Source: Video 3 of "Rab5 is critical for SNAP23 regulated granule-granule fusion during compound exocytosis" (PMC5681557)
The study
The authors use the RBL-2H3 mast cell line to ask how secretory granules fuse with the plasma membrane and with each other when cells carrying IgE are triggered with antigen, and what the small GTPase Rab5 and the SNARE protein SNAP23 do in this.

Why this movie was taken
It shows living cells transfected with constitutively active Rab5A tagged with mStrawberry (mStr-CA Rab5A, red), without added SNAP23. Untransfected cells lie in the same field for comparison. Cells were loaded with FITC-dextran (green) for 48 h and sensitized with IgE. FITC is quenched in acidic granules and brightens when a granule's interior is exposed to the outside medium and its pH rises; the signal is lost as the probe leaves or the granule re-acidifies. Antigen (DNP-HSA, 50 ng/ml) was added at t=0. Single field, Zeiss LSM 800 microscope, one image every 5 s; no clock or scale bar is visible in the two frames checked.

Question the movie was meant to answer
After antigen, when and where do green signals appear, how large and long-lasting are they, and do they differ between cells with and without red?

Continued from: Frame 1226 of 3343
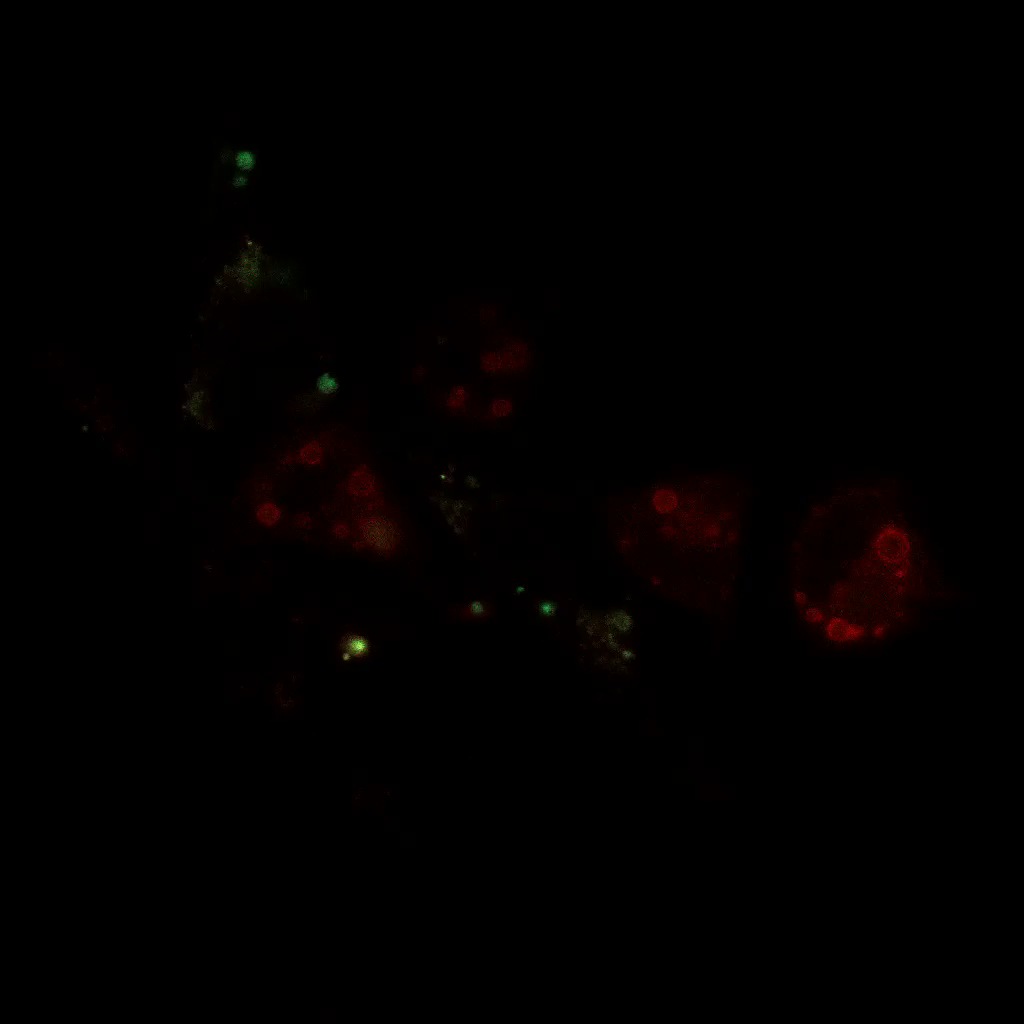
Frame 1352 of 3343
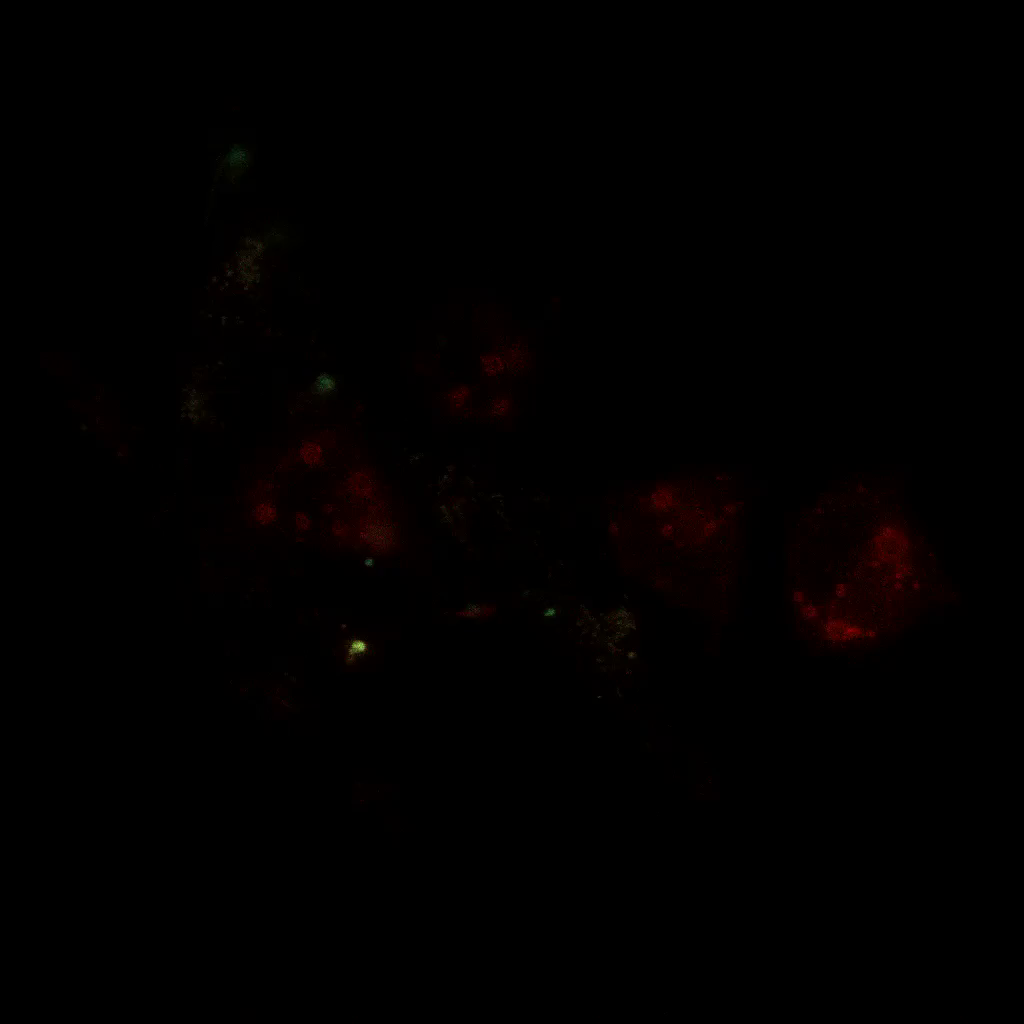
FITC release is most clearly seen outside the four main Rab5A cells. Below the earlier responder, a tiny faint point, visible in the same place for many images beforehand, flashes strongly for a single view (near frame 1267) and is then gone, while its neighbours hold steady. A single granule in an apparently untransfected cell that neutralises and empties completely within one image fits this better than a drifting dextran particle, which should not have been sitting there already.

Beside the mottled patch, a larger faint compartment brightens, drifts outward and then fades more slowly. Because its surroundings stay constant at first, I was too quick to prefer focus for its earlier changes; partial neutralisation followed by dextran loss or re-acidification is also possible.

The compartment against the weak Rab5A patch brightens and becomes elongated, perhaps as its membrane or cell process deforms.

At the end, FITC and Rab5A dim together and the Rab5A rings lose their dark centres as other small vesicles appear. This points to a focal shift, so neither the late losses nor the new spot under the responder can be called release or fusion.

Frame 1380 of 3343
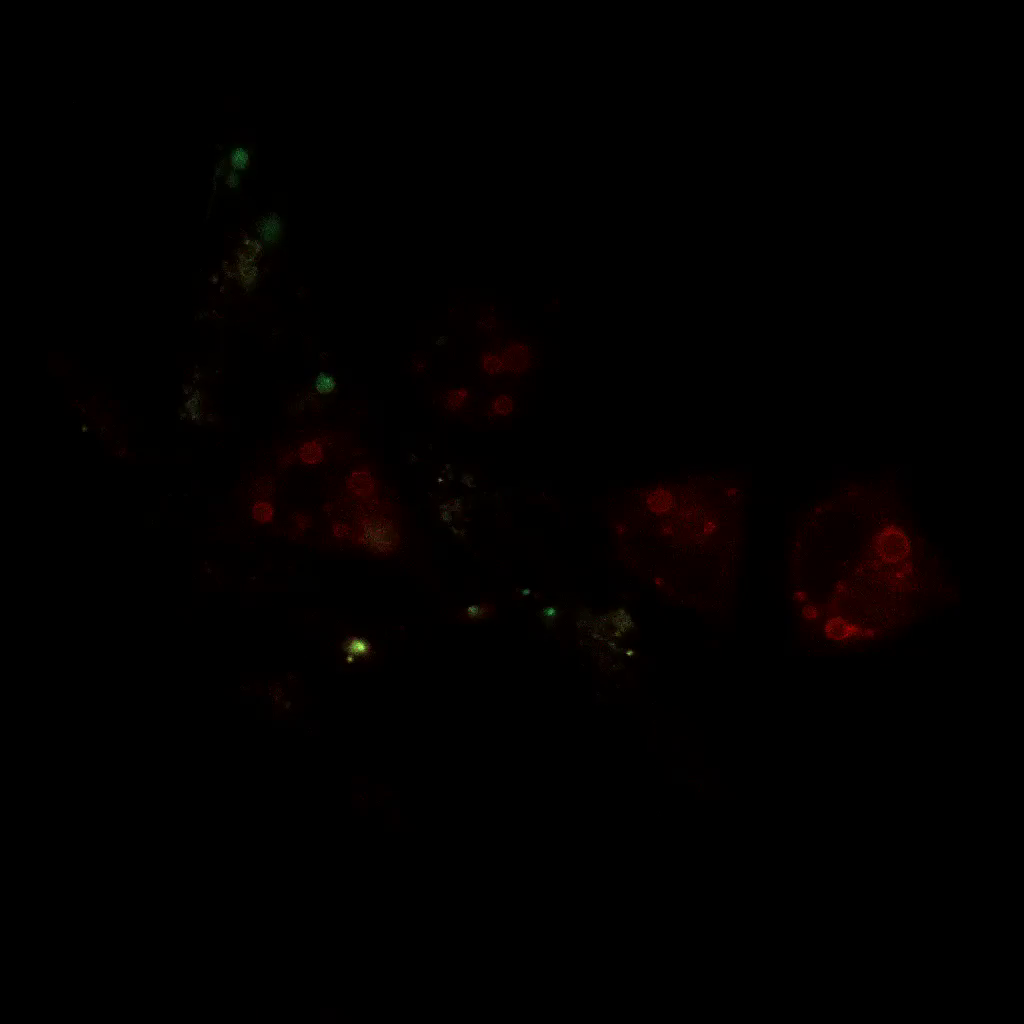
The cells probably released little here: membranes and dextran-bearing compartments return together, as expected when focus recovers. The CA Rab5A vesicles regain sharp rims and FITC-dark interiors, the largest still spanning roughly a quarter of its cell's width. They therefore did not collapse or merge during the dimming, and none shows FITC release.

The round compartments beside the earlier responder and the mottled patch also brighten again in their former places, as does the outer spot with its smaller partner. They still hold unquenched dextran, so their preceding losses were not emptying. The compartment against the weak Rab5A patch is again compact, so its elongation was more likely a different optical slice than membrane deformation.

One exception is the small FITC spot under the responder, which vanishes early, before focus improves, and stays absent. A single granule briefly neutralising and losing its dextran would fit, but so would a drifting particle. A tiny spot between the cells strengthens gradually, which focus alone could explain.

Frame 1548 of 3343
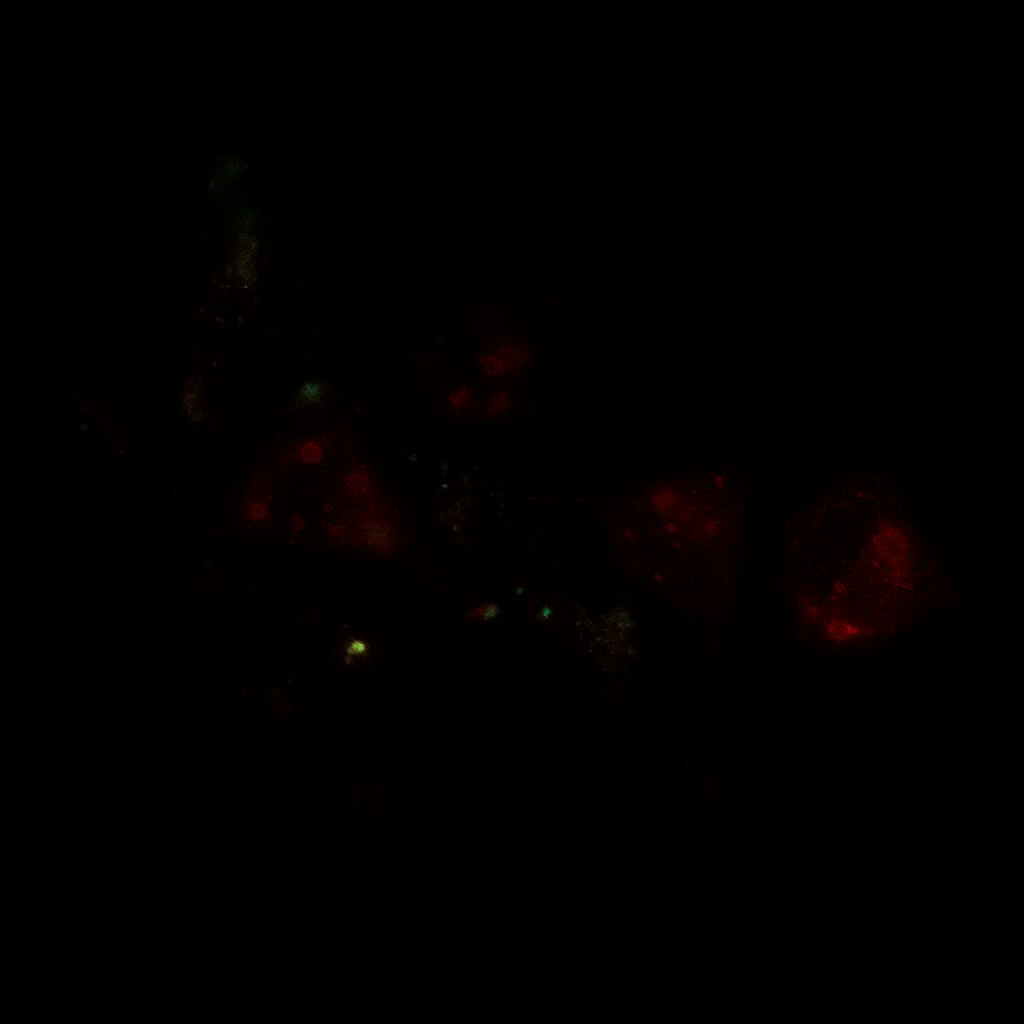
The four main CA Rab5A cells still release no visible FITC, but a small body between them changes its internal arrangement. Its dextran compartment starts on one side of the weak Rab5A patch, passes beneath it and ends on the opposite side, becoming elongated as it goes. The two probably roll or rotate as one unit, perhaps in a thin cell process or a detached fragment. The dextran stays mostly beside the Rab5A, not inside a Rab5A ring, so they seem to be adjoining compartments. I was too quick to attribute its earlier elongation to a different optical slice.

The round compartment beside the earlier responder drifts away from its old position and dims gradually, as do those near the mottled patch. Slow dextran loss or re-acidification could contribute, but focus also worsens, partly recovers and worsens again. The final blurring of the Rab5A rings and near-loss of the outer spots therefore cannot be read as vesicle collapse or emptying.

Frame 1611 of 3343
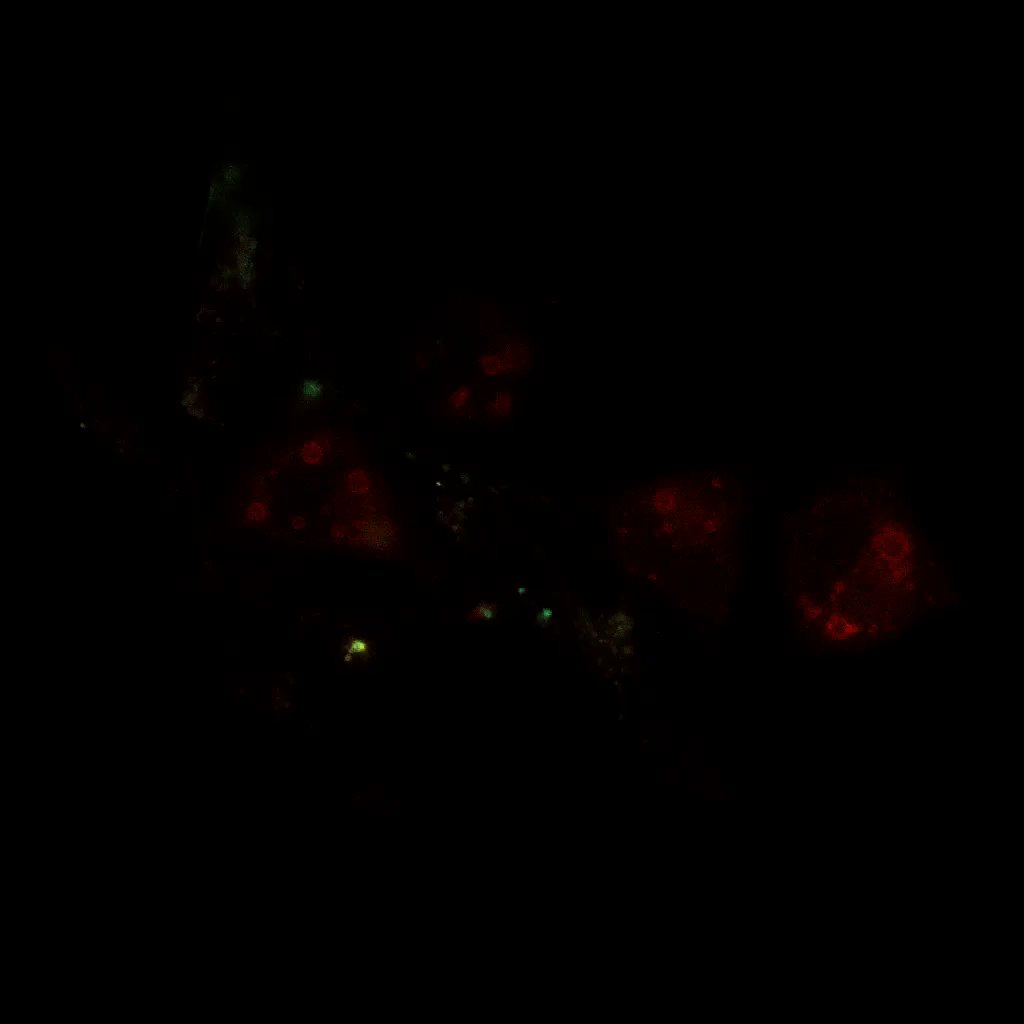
The cells keep their dextran and their giant vesicles here, with no convincing new granule opening. As focus recovers, is briefly lost and returns, CA Rab5A resolves again into rings around FITC-dark interiors in the same places, so these vesicles neither collapse nor empty. The round FITC compartment beside the earlier responder and the outer spot near the mottled patch also return. I gave too much room to slow dextran loss from them; most of the previous dimming was focal.

The sharper view shows the mottled areas between the Rab5A cells as clusters of small compartments, several times narrower than the largest Rab5A rings. They are probably ordinary granules or lysosomes in untransfected cells, consistent with CA Rab5A enlarging vesicles by fusion, though their weak signal in both channels may be partly autofluorescence. The dextran beside the weak Rab5A patch stays attached and becomes more compact, without clear further rotation.

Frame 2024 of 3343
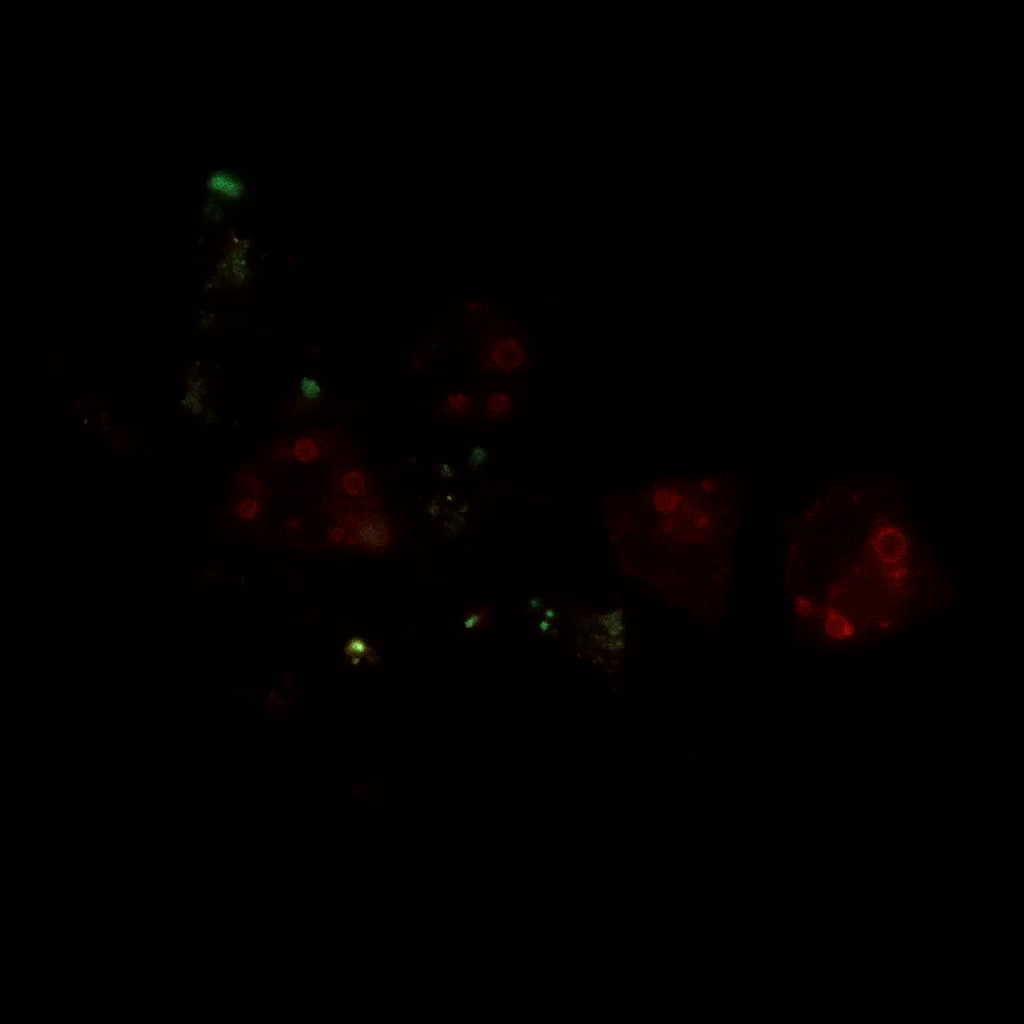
The clearest activity is again outside the main CA Rab5A cells, but it is mostly movement of dextran-bearing bodies already present. Beyond the mottled patch, the outer compartment, its smaller partner and the compartment that lay beside the patch all look strongly lit once the optical plane rises, and each can be followed from its earlier position. The patch-side one travels outward, the two large ones draw together, and they end as one elongated body. They were therefore not newly opened granules. Fusion, overlap or a retracting cell process could bring them together. Focus accounts for much of the sudden brightening, yet the signal recovers and stays strong after the Rab5A rings sharpen again, so they clearly hold neutral dextran. The final body is about as wide as a giant Rab5A ring, so large, lasting FITC compartments do not require visible Rab5A.

A separate spot appears at the end beside the central granule cluster, too late to tell release from focus. A tiny spot under the responder flashes for one view with nothing there before or after, so a drifting particle is as likely as a fusion. The dextran beside the weak Rab5A patch becomes rod-shaped and switches sides again, supporting rotation of the pair.

All four Rab5A cells keep FITC-dark ringed vesicles; one ring looks larger, probably because it is cut nearer its middle.

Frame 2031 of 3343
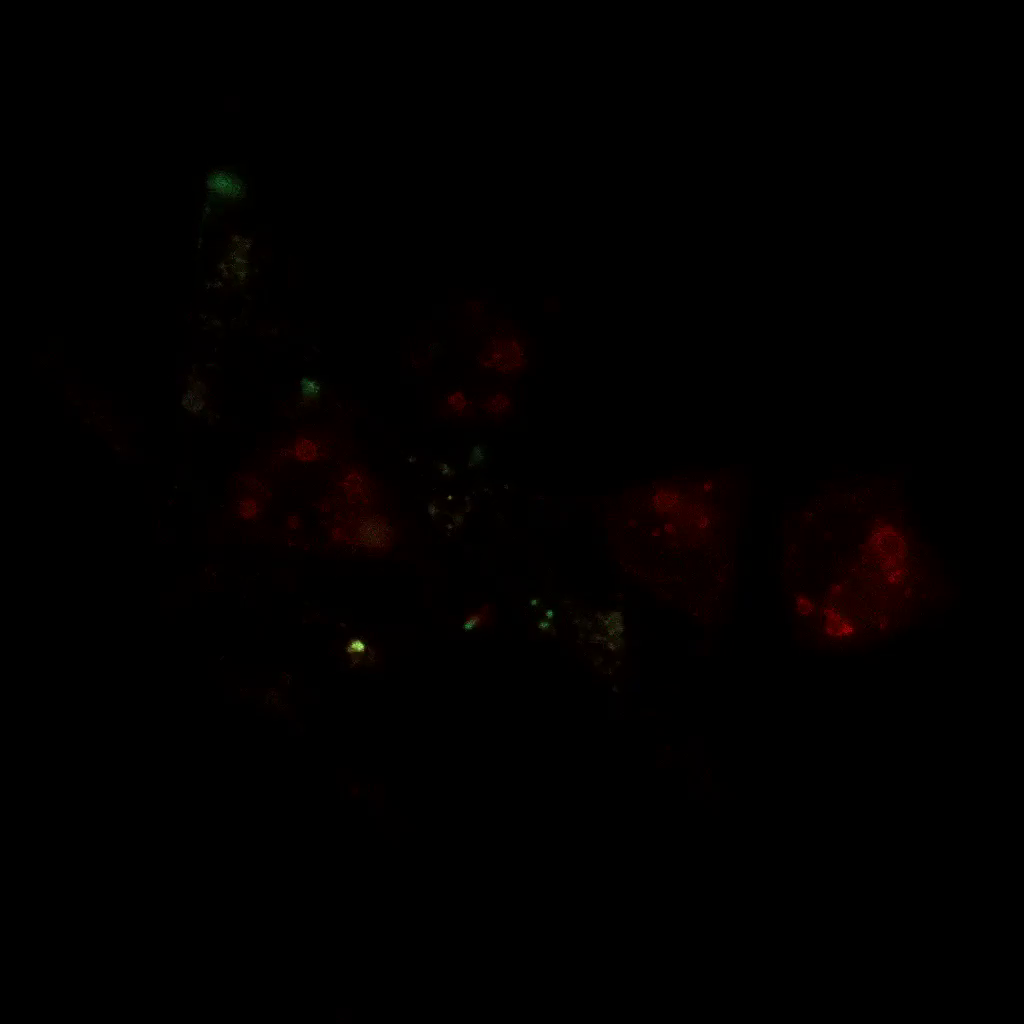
The cells probably did nothing new in this very short interval; the optical plane moved to a different height in them. In all four main cells the CA Rab5A rings lose their dark centres together, within a couple of views, as expected when giant vesicles are cut nearer their caps and not when they collapse or fuse. In the Rab5A cell to the right of the centre, a few small Rab5A spots come into view below its large vesicle. They are probably smaller endosomes lying at that height, so the giant compartments coexist with small ones that have not merged into them. None of these vesicles shows FITC release.

Outside these cells, the elongated FITC body beyond the mottled patch dims slightly but stays in one piece, so its dextran is still retained. The spot beside the central granule cluster fades along with the focal change, which leaves the case for its recent appearance being a granule opening weak. The dextran beside the weak Rab5A patch keeps its side.

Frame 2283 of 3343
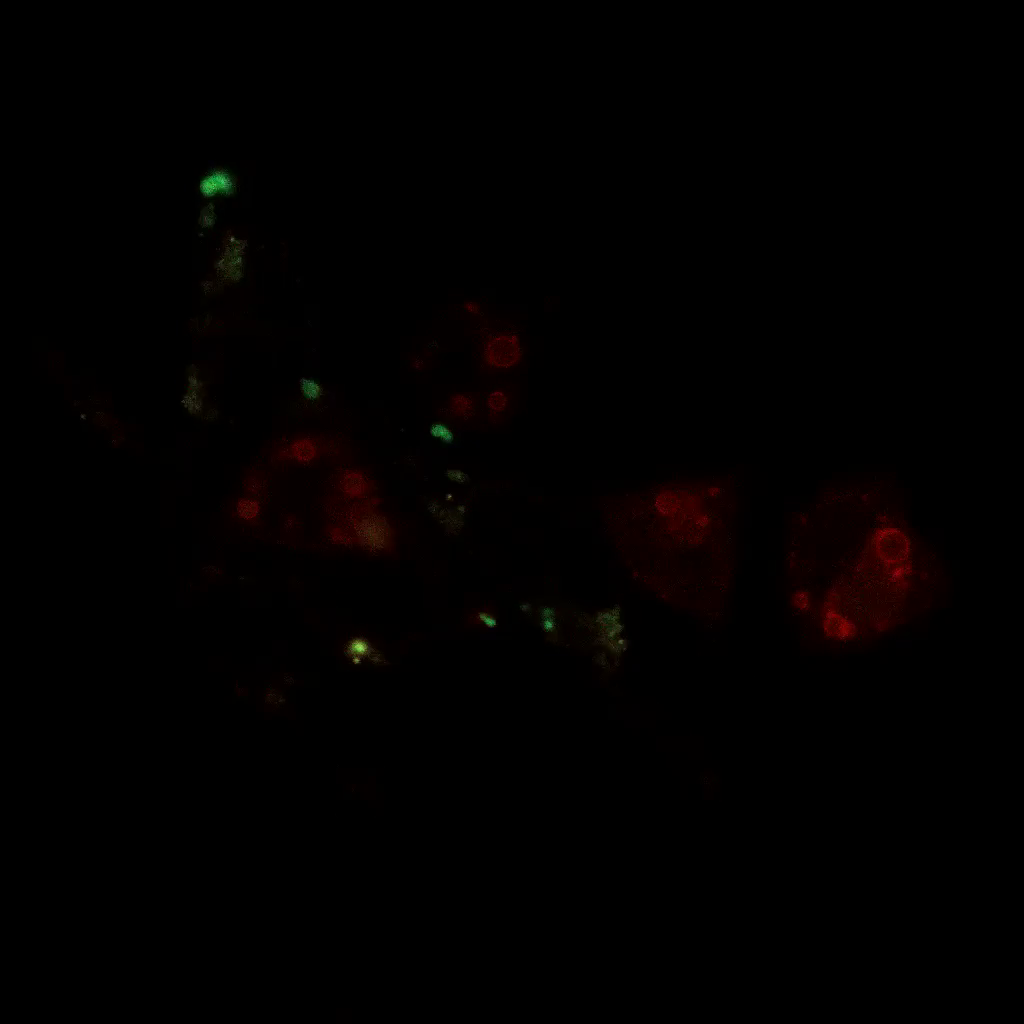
The main CA Rab5A cells still release no visible FITC. As focus recovers, their vesicles resolve again as smooth rings with FITC-dark interiors, so the giant compartments stay intact and either acidic or poor in dextran.

The dextran compartment beside the central granule cluster returns strongly and stays lit while moving steadily away from the cluster, by about the width of the largest ring next to it, and tilting as it goes. Its last fading was therefore focal, not emptying. Lasting signal on a moving body suggests neutral dextran held in a compartment carried by a thin cell process or a drifting fragment, rather than a granule collapsing into the membrane. Its opening cannot be timed, because it brightened as focus returned.

The dextran beside the weak Rab5A patch swings to the other side yet again, supporting a tumbling unit.

The outer FITC body remains bright but two-lobed, so I was too ready to describe its parts as joined; they may only be touching.

